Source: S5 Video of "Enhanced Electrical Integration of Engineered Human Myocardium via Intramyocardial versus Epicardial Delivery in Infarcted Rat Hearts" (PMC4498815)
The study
The authors put human embryonic stem cell-derived cardiomyocytes into athymic rat hearts four days after ischemia/reperfusion injury, as injected dispersed cells, injected micro-tissue particles (about 1000 cells each) or patches sutured on the epicardium, and test whether the grafts integrate electrically with the host heart.

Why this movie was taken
It is the example for the micro-tissue particle group, injected into the left ventricular wall. Four weeks after implantation the heart was removed, perfused on a Langendorff apparatus at 37°C and mechanically arrested with BDM. It is filmed at its spontaneous rate, without pacing. Only the human graft cells (H7 or RUES2 line; which one is not stated) carry the calcium sensor GCaMP3, brighter when calcium rises; host cells do not. Single grayscale panel, CCD camera on an epifluorescence stereomicroscope. The host ECG was recorded separately and is not visible in the frames supplied. Frame interval and scale not stated.

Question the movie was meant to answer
Does the graft show calcium signals over time, and how does their timing relate to the host heart's ECG?

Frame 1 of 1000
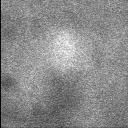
The human graft is a small island of stem cell-derived cardiomyocytes in a rat left ventricular wall, injected as micro-tissue particles into infarcted muscle four weeks earlier. In cardiomyocytes generally, an action potential opens L-type calcium channels, the entering calcium releases more from the sarcoplasmic reticulum, and pumps and exchangers then clear it. Each excitation should therefore give one GCaMP3 flash in the graft, while unlabelled host muscle gives none of its own. BDM suppresses cross-bridge cycling so the heart can be filmed, so brightness changes should mostly report calcium rather than movement, although in other preparations it also alters electrical behaviour (PMC10952556).

The experiment asks who triggers the graft. If gap junctions join it to host myocardium, its transients should follow each host beat at a fixed delay; if scar insulates it, it may fire on its own pacemaker activity, as immature human cardiomyocytes often do, or stay quiet.

At this moment one diffuse patch outshines the surrounding wall, probably graft cells expressing GCaMP3, blurred by scattering in overlying tissue. The dimmer, uneven surroundings are probably host autofluorescence. One frame cannot tell whether the patch is at resting calcium or partway through a transient, since GCaMP3 has some fluorescence at rest; only a rise and fall strongest in it would show excitation.

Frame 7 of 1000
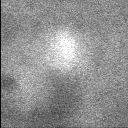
The graft cardiomyocytes are now excited: GCaMP3 in the island rises by about a tenth within four frames, so cytosolic calcium is rising in the human cells. This supports the earlier reading that the patch is graft. The gain is largest there, but not exclusive to it. A fainter area beside the dark band brightens by about 8%, and the more distant wall by only 1-3%. A change in illumination should lift all areas by about the same fraction, so it does not explain this gradient. The weak gains are probably graft light scattered through the wall, with some movement, and the fainter area could hold deeper or sparser graft cells.

Calcium signal peaks at about frame 5 and is level to frame 7. The whole island brightens together without a visible wavefront, as expected if its cells are coupled to one another, although tissue scatter could hide a fast wave. GCaMP3 also lags and smooths the true calcium rise.

One upstroke does not show whether a host beat or the graft's own pacemaker activity triggered it; repeated transients matched to the ECG would.

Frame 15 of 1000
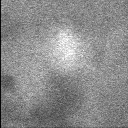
The graft cardiomyocytes are now recovering from their first excitation: GCaMP3 fades steadily across the island over these eight frames and has lost about two-thirds of what it gained after frame 1. The fainter area beside the dark band fades with it, and the rest of the wall by only a few percent. This rise and fall, strongest in the patch, make a calcium transient in the human cells, with the weaker change around it probably scattered graft light or additional, dimmer graft.

The fall is slower than the rise, which was over within about four frames. In cardiomyocytes, release is a brief, regenerative burst, whereas clearance depends on SERCA pumping calcium back into the sarcoplasmic reticulum and the sodium-calcium exchanger expelling it. Immature human cells generally clear calcium slowly, and GCaMP3 itself releases calcium slowly, at about 5 per second at 37°C in vitro (PMC4630588), which probably stretches the decay further, so pump speed cannot be read directly from it.

The island dims as a whole, again consistent with coupled cells, and remains brighter than its surroundings. What triggered this beat is still open.

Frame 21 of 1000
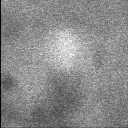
The graft cardiomyocytes are still clearing calcium and approaching rest. GCaMP3 dims gradually through the core of the island over these six frames, with no new upstroke, while the surrounding wall stays about as bright as before. The human cells have therefore not been excited again in this interval. SERCA and the sodium-calcium exchanger are probably removing the remaining cytosolic calcium, refilling the sarcoplasmic reticulum for the next release, and the sensor's slow calcium unbinding adds to the tail. Photobleaching could also dim the patch, but it would not explain the rise that came first.

The island remains brighter than the wall. Part of that glow is probably the sensor's resting fluorescence and part may be calcium not yet cleared; the level just before the next upstroke would separate them. That upstroke would also give the first beat-to-beat interval, which is what has to be matched to the host ECG. Until then, the trigger remains unknown.

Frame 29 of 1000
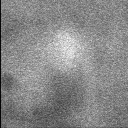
The graft cardiomyocytes remain between beats, in the late tail of the first transient, and are still clearing calcium. GCaMP3 keeps falling slowly over these eight frames, by about a fifth of the whole excursion, and ends below its level at frame 1, so the first frame was probably not at rest. The loss is larger along one flank of the island. The wall around frame 27 also shifts slightly sideways, so part of that asymmetry is probably residual tissue movement. Most of the releasable calcium has probably been cleared by now, so the glow that persists is increasingly likely to be the sensor's resting fluorescence, with out-of-focus light adding to it, but no clear plateau has been reached.

No second upstroke appears, so about 24 frames have passed since the peak at frame 5, against a rise of about four. The human cells are therefore not firing in rapid succession, and no local flare suggests spontaneous calcium release, although blur would hide single-cell events. This pause could be the host's own beat interval or the graft's pacemaker interval. A host ECG beat falling within it without a graft response would argue against one-to-one coupling.

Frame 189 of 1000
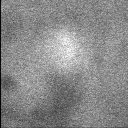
The graft cardiomyocytes are firing repeatedly, but not like a metronome. Six more upstrokes occur between frames 29 and 189, and the intervals alternate long and short: about 31, 27, 30, 26, 30 and 26 frames. In the latest beat GCaMP3 is lowest near frame 169, jumps across the whole island by frame 175 and has lost most of that gain by frame 189. The release machinery therefore still gives a fast upstroke and slower recovery, which suggests that the sarcoplasmic reticulum refills between beats. The low level before this upstroke matches frame 29, so there is little bleaching.

The host wall also moves. In the beat average, well away from the graft, it shifts one way about six frames before the graft's upstroke, then swings back by about 2% of the field width as calcium rises. BDM has evidently left some contraction. Movement that begins before graft calcium rises is hard to blame on the graft pulling the wall, and probably means the host beats just ahead of it.

The alternation could come from an uneven host rhythm conducted into the graft, from variable conduction between them, or from an irregular graft pacemaker. The ECG would show whether it has the same long-short pattern.

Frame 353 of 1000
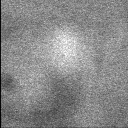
The graft cardiomyocytes are still cycling calcium with no sign of rundown. Six upstrokes fall in this stretch, at intervals of about 25, 31, 26, 30, 26 and 26 frames. No beat is dropped, but the strict long-short alternation has given way to groups, with two short intervals sometimes following one long one. In the latest beat, GCaMP3 is lowest near frame 333, peaks across the whole island at frame 339, is already falling at 343 and has lost over four-fifths of its gain by frame 353. The wall follows weakly, by a few percent. Frames 189 and 353, each about 17 frames after an upstroke, have the same brightness, so calcium release and clearance have not changed and sensor bleaching is slight.

The mean interval is still about 27 frames, but it is made of two kinds of beat, near 26 and near 30, with almost nothing between. That favours a patterned trigger over random jitter.

Perfusion and excitability are evidently good enough to sustain repeated firing in the human cells. A patterned host rhythm or intermittent conduction delay could produce such grouping; an irregular graft pacemaker cannot be excluded without the ECG.

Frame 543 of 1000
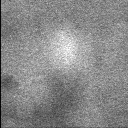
The graft cardiomyocytes keep the same calcium transient more than halfway through the movie while their rhythm stays uneven. Seven upstrokes occur in this interval, separated by about 31, 25, 24, 25, 30, 26 and 30 frames: a run of three quick beats, then a return to long-short alternation. In the latest beat, GCaMP3 reaches its low point near frames 523-525, peaks across the whole island by frame 529, begins to fall by 533 and has lost about four-fifths of its gain by 543. Frames 353 and 543, both about 16 frames after an upstroke, match, so neither release nor clearance has run down.

The short and long beats differ mainly in how long the island waits at low calcium before the next upstroke. The upstroke and early decay are the same in both, so it is the timing of the trigger that varies rather than the calcium machinery. Nor is a beat skipped, since a missed one would double the interval.

Each upstroke still involves the whole island, with no separately timed region, as expected if its cells share one trigger. An irregular sequence is a useful fingerprint: if the host ECG shows the same order of long and short intervals at a fixed delay, host capture would be much better supported than by rate alone.

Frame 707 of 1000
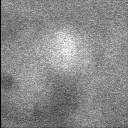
The graft cardiomyocytes keep the same calcium handling and the same grouped rhythm. Six upstrokes fall in this stretch, at about 27, 30, 26, 25, 25 and 31 frames. The last, long interval lets GCaMP3 sink to its low level over frames 683-689. It then jumps across the whole island by frame 693, has lost nearly a third of its gain at 697 and more than four-fifths by 707. Frames 543 and 707 match, so neither rundown nor heavy bleaching is evident.

Peak brightness is nearly the same from beat to beat, whether the preceding interval was long or short. The rhythm varies, but the size of the transient does not, so there is no calcium alternans, and the sarcoplasmic reticulum probably refills enough even in the shorter intervals. GCaMP3 could hide small differences by smoothing fast peaks.

The wall away from the graft again starts to shift a few frames before the island brightens. A shared trigger that reaches the host first is the better reading, but it still needs the ECG, because the movement is small and the sensor itself reports calcium late.

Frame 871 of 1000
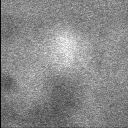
The graft cardiomyocytes are still beating late in the movie, with calcium release as strong as before. Six upstrokes occur here, at intervals of about 26, 30, 26, 30, 26 and 25 frames, so the long-short alternation has largely come back. The latest beat ends a short interval: GCaMP3 is still falling through frames 847-851 when the next upstroke cuts it off. The island is about halfway up at 853, peaks near 855-857, then fades to a late-decay level at 871. It brightens broadly, with no clear leading edge. That fits coupled cells, though scatter could still hide a fast wave.

After short intervals like this one, calcium signal does not fall quite as far as after long ones, by roughly a twelfth of the transient. Clearance, or the sensor's own slow release of calcium, therefore takes up the whole short cycle. A faster trigger would probably leave more calcium signal between beats.

The island is slightly dimmer at 871 than at 707 because it is caught about one frame later after its upstroke, not because release is failing. The host wall's movement before each upstroke continues to suggest the host leads, but the cause of the uneven intervals stays open without the ECG.

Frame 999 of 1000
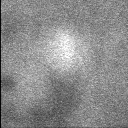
The graft cardiomyocytes end the movie still firing, with calcium release and clearance intact. The last five upstrokes come at about 25, 31, 26, 25 and 31 frames, one long interval after every two or three short ones. In the final long interval GCaMP3 fades from frame 971 to its low point near frame 985, is about halfway up across the whole island by 989, peaks near 991-993, and is falling again at 999. Frames 971 and 999 lie on the same decay course, so these two neighbouring beats recover at a similar pace, and the last peak is about as high as the first.

There are 37 upstrokes in all, with no dropped beat. Their 36 intervals average 27 frames but fall into two groups, 22 near 26 and 14 near 30. Over the same beats the wall away from the graft shifts about six frames ahead of nearly every upstroke, after long and short intervals alike.

The movie thus shows living, excitable human cells that fire together, probably through coupling within the graft. Wall movement that anticipates an irregular graft beat favours host capture. It is indirect, and only a constant delay between each ECG beat and each transient would settle the matter.

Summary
The human graft cardiomyocytes act as one excitable island in the rat ventricular wall. Each action potential should open calcium channels and release sarcoplasmic reticulum calcium, which SERCA and the sodium-calcium exchanger then clear. GCaMP3 reports each cycle as a rise of about 12% over four to five frames and a fall that is half complete about seven frames after the peak. A fainter area beside the dark band pulses in step with it (about 9%), and the distant wall more weakly (1-4%), probably through scattered graft light and movement, perhaps with some deeper graft.

There are 37 upstrokes and none is dropped, but the rhythm is not even. The 36 intervals average 27 frames and fall into two groups, 22 near 26 and 14 near 30, often alternating (frames 1-189) and sometimes with two or three short ones in a row (frames 367-441). Transient height stays constant throughout and the low level does not drift, which argues against failing release, calcium alternans or heavy bleaching.

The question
Partly answered. The graft clearly shows repeated calcium transients from start to finish. Timing relative to the host is not answered directly, because the ECG is not in these frames and host cells carry no sensor. One indirect clue points to the host. The wall away from the graft shifts about six frames before nearly every graft upstroke, then swings back by about 2% of the field width. This movement keeps its place before the next upstroke in both short and long cycles, so it is probably residual host contraction that leads the graft one-to-one. The graft pulling the wall would not explain movement that starts before its own calcium rises, although sensor delay makes the true lead shorter than it looks.

Rate and regularity do not decide it. In the companion movies, the graft described as 1:1 with the host (S4) and the uncoupled epicardial patch (S6) both fire more evenly than this one. Host coupling would need one transient after every QRS complex at a constant delay, with the same long-short order in the ECG, preferably also when the host is paced faster.

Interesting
1. The uneven intervals are the movie's fingerprint. An irregular host rhythm, variable conduction into the graft or an irregular graft pacemaker could each cause them. In other work, stem cell-derived grafts in injured hearts show incomplete coupling and activation that varies from beat to beat (PMC7523067), and freshly implanted tissues show intermittent entrainment (PMC12477673). Confidence in the pattern is high, but low in its cause. The ECG, or pacing the host at a fixed rate, would separate them.

2. The core of the island reaches half its rise within about 0.3 frame everywhere, with no visible wavefront. One margin seems one to three frames later, but movement affects it. Its cells are probably well coupled, or host muscle excites them at several points. Confidence is moderate. Faster optical mapping and connexin 43 staining would test this.

3. Calcium clearance fills the short cycles, so the next upstroke arrives before the signal is fully down (frames 847-851), whereas long cycles reach a lower level (frames 683-689). Slow SERCA uptake could limit how fast a host the graft can follow. Confidence is low to moderate, because GCaMP3 itself releases calcium slowly (PMC4630588). Stepwise pacing with a faster indicator would reveal alternating or dropped beats.

